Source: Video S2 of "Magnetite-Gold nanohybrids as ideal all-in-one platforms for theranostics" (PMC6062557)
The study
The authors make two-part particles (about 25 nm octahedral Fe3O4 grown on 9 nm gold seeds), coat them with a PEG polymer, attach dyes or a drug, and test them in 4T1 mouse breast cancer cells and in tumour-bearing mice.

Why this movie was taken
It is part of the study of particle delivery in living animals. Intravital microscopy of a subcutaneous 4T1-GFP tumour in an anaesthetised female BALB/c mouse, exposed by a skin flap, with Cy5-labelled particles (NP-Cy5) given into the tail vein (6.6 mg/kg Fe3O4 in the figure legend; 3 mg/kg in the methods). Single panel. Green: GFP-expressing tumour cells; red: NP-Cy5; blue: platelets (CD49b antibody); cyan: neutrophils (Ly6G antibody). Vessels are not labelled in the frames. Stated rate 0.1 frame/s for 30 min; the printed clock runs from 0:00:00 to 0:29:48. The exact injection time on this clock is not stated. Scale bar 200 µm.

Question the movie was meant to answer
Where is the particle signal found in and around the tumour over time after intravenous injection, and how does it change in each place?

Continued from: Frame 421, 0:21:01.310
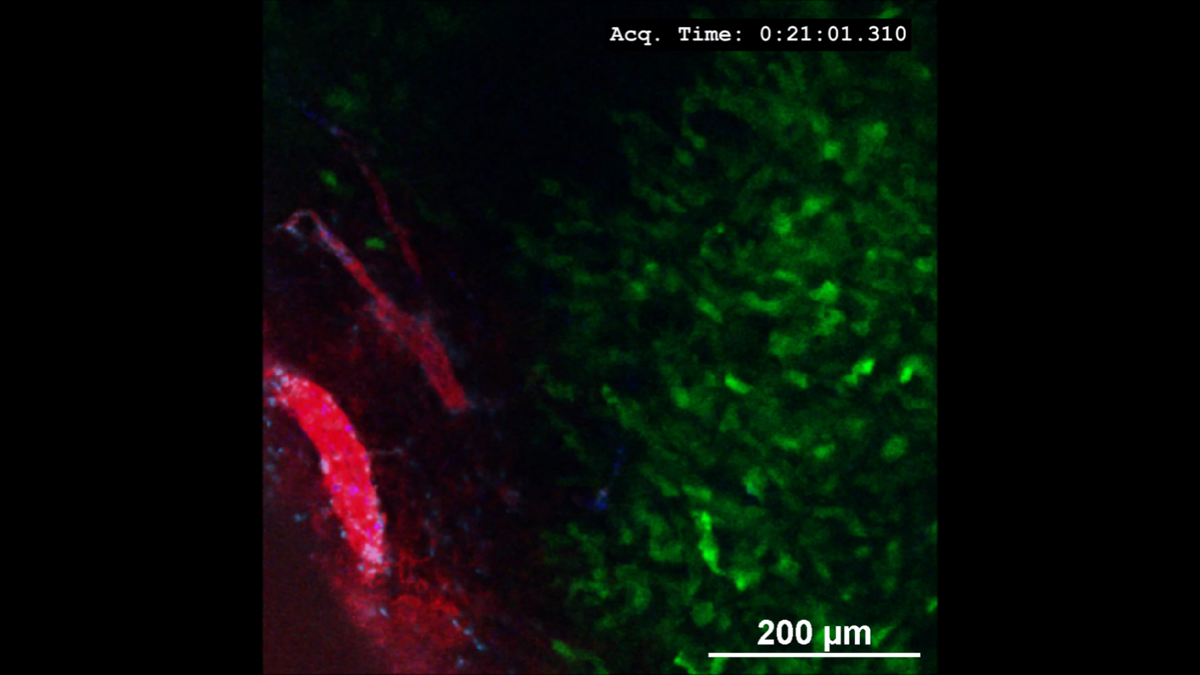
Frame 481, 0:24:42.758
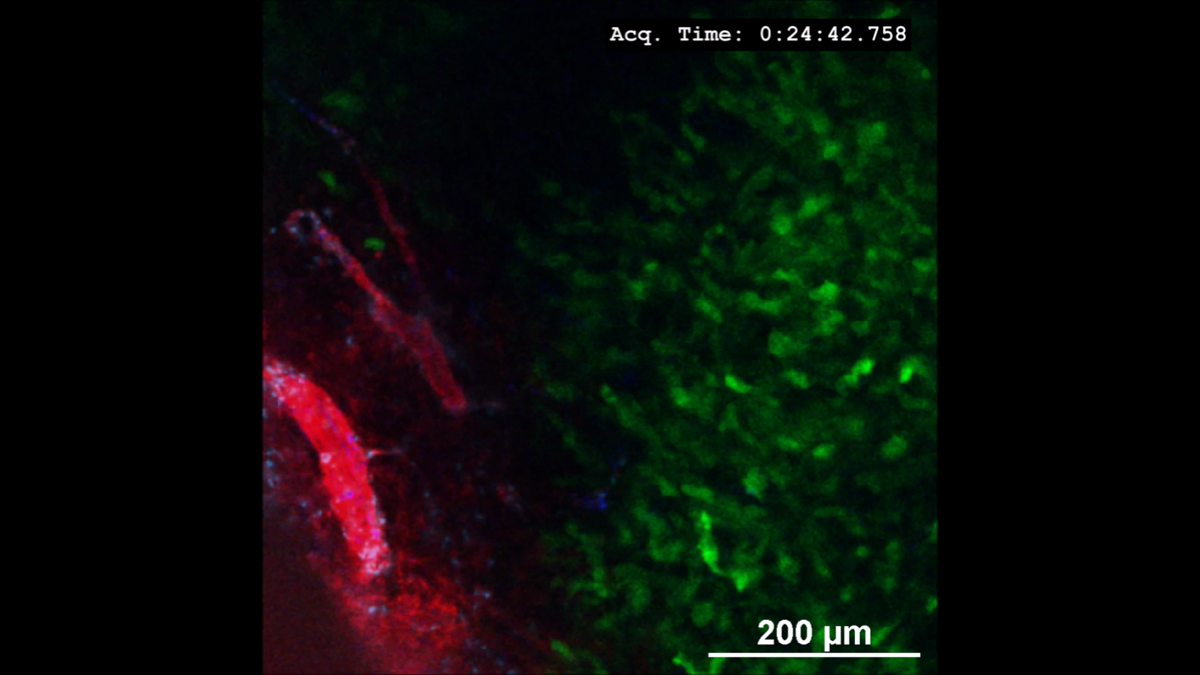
Another Ly6G-positive cell with NP-Cy5 is leaving the larger vessel, this time at the tumour-facing thread that two neutrophils used earlier. A signal bearing both markers bulges at the thread's root from about 22:30 and by 24:42 lies along the thread, NP-Cy5 ahead and Ly6G behind. A neutrophil carrying particles is the likeliest reading. The earlier cells there carried little NP-Cy5, so plasma is not simply pushed ahead of every cell, although plasma entering a small branch remains possible. Repeated exit at one spot fits the hotspots seen in other inflamed venules, where several neutrophils leave through the same patch of wall (PMC9672103). GFP-positive cells keep nearly the same outlines, so a depth shift does not explain the movement.

Neutrophils persist along the wall, while several scattered outside crawl at about 3–5 µm/min. Leakage continues: haze beyond the vessel's lower end rises by roughly a seventh at almost constant depth, its texture strengthening only in proportion, so collection in phagocytes is possible but not shown. The smaller, unsaturated vessel is no dimmer, so particles still circulate nearly 23 minutes after arrival. The bulk of the GFP-positive tumour still shows no clear uptake.

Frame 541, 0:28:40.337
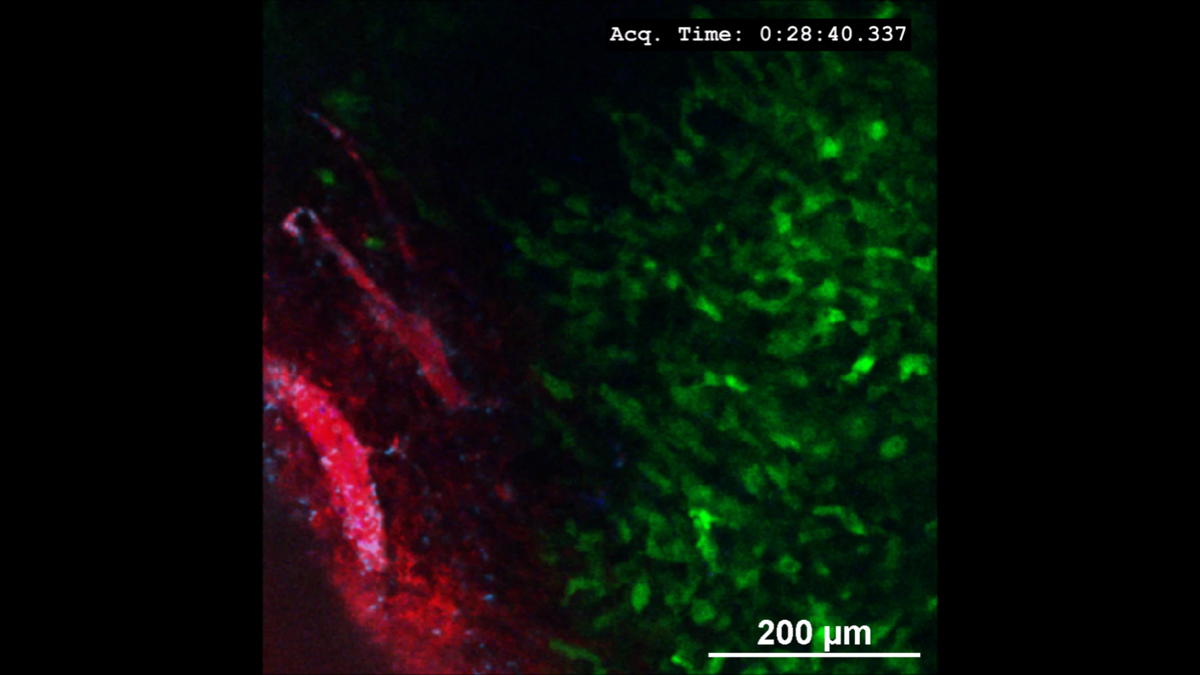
The Ly6G-positive cell with NP-Cy5 crawls out along the tumour-facing thread, its two signals advancing together by roughly 20 µm in four minutes, or about 5 µm/min. They stay about 10 µm apart with NP-Cy5 in front, and the thread behind is left nearly empty. That suits a particle-bearing neutrophil, or a second phagocyte followed closely by one, better than plasma filling a branch, which should keep the root filled; the carrier's identity remains unproven.

Leakage goes on alongside. By 27:49 the haze beyond the larger vessel's lower end is about a third stronger than at 20:09, when GFP-positive cells had almost identical outlines, and it now reaches the outermost tumour cells at the lower border. In the last 35 seconds GFP outlines change across the whole tumour, the CD49b patch, already weakening, fades further and the far small vessel shows clearer NP-Cy5. This is probably an abrupt depth shift, not new perfusion or platelet loss, and it may also explain some added specks around the vessels.

Both vessels still carry NP-Cy5 nearly 27 minutes after arrival; the unsaturated one is perhaps a tenth dimmer at matched depth than at 20:09. The GFP-positive tumour still shows no clear uptake.

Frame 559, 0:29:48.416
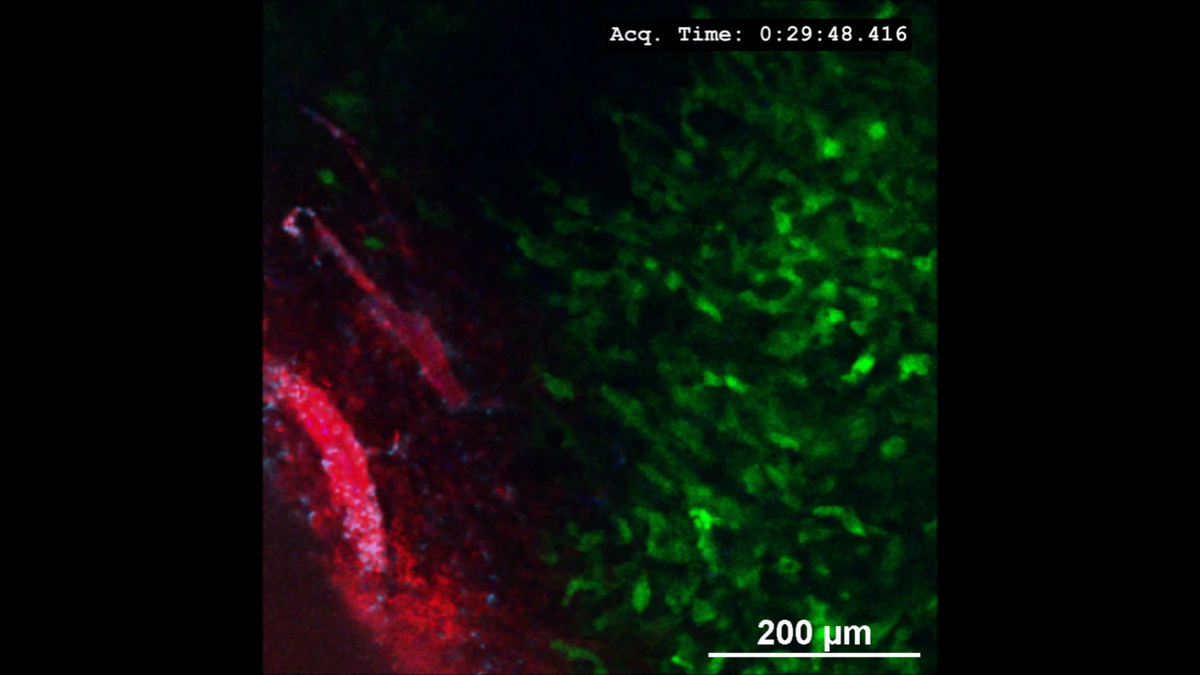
The tumour margin changes slowly over this last minute, but particles and cells are still moving. The Ly6G-positive cell on the tumour-facing thread keeps advancing, both its signals shifting a further 4–5 µm and turning at the thread's end, where the first neutrophil also turned off. A crawling particle-bearing leukocyte remains the likeliest explanation, with some NP-Cy5 left at the root.

The haze beyond the larger vessel's lower end grows by about 5% at nearly constant depth, and that at the lower tumour border by about 10%, so leakage has not ended. At that border NP-Cy5 is weaker on GFP-positive cells than in the gaps between them, as expected of particles spreading through interstitial space without clear uptake; deeper in the dense tumour none is visible.

The larger vessel is still bright nearly 28 minutes after arrival, so particles have circulated through the whole recording. CD49b-positive flecks in its lumen change from frame to frame, as passing platelets would. More ring-shaped cells appear over its upper half while the smaller vessel dims slightly, which a small depth change explains better than recruitment or falling plasma levels. Entry into tumour cells after half an hour remains untested.

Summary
Blood delivers NP-Cy5 to the margin of a 4T1 tumour, and particles then leave the vessels by slow leakage and, probably, with some neutrophils. At 0:00 neutrophils already lined two vessels in the GFP-poor border, with no clear particle signal. Particles arrived near 2:01 and filled the larger vessel within tens of seconds, as a plasma bolus would. Its display stays near ceiling to 29:48, but the smaller, unsaturated vessel changes little at matched depth until about 20 minutes and falls perhaps a tenth by 28, so many particles keep circulating.

Outside the vessels, haze rises almost steadily from about 3 minutes to the end, strongest beyond the larger vessel's lower end and also on its side away from the tumour. Focus wanders, as GFP outlines show, but frames at matched depth still differ: the haze is about sixfold stronger at 13:22 than at 2:18. Neutrophils leave the larger vessel repeatedly at about 4–6 µm/min; the later two followed in detail travel with NP-Cy5. The neighbouring vessel's dim, cell-rich stretch fills between about 16 and 21 minutes as its blood-cell signal falls. GFP-positive cells show no clear uptake.

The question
The movie largely answers this. NP-Cy5 is absent at 0:00, enters vessels around 2:01–2:18, and remains bright in them through 29:48. Signal outside vessels rises progressively and spreads toward the tumour, reaching the outermost GFP-positive cells at the lower border late, where it is weaker on the cells than between them. The dense tumour beyond stays without visible signal. Arrival, retention in plasma and progressive extravascular accumulation are clear; slow leakage is its likeliest cause. A single plane and unlabelled vessel walls prevent firm assignment to interstitium, phagocytes or capillaries. Uptake after 30 minutes and tumour-core delivery are untested.

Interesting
First, extravascular signal concentrates beyond one vessel end. This could mean focal permeability at a venular segment, resembling the broad leaks reported for magnetite particles in 4T1 tumours (PMC10674452). Confidence is high that signal accumulates, moderate for the site of leakage. Z-stacks with labelled endothelium and a co-injected inert dextran would locate it.

Second, compact NP-Cy5 signals moved outward just ahead of Ly6G at two exits, from about 15:20 to 20:30 and from 22:30 to the end, at about 5–6 µm/min. Neutrophils using the same exits earlier carried little NP-Cy5, so cells may have picked up particles in blood before leaving. Confidence is moderate for carriage by a leukocyte, low for uptake by the neutrophil itself. Faster 3D imaging with myeloid and endothelial markers, and neutrophil depletion, would test this.

Third, neutrophils lined vessels before particles arrived, so particles did not cause that initial adhesion; surgery or tumour inflammation might. Ly6G signal along the lower tumour-facing wall then roughly doubles by 13:22 at matched depth, while the late increase over the lumen is largely drift. Confidence is high for the timing, low for the cause. Depth-corrected counts in vehicle-injected and window-chamber mice would distinguish surgery, tumour and particle effects.

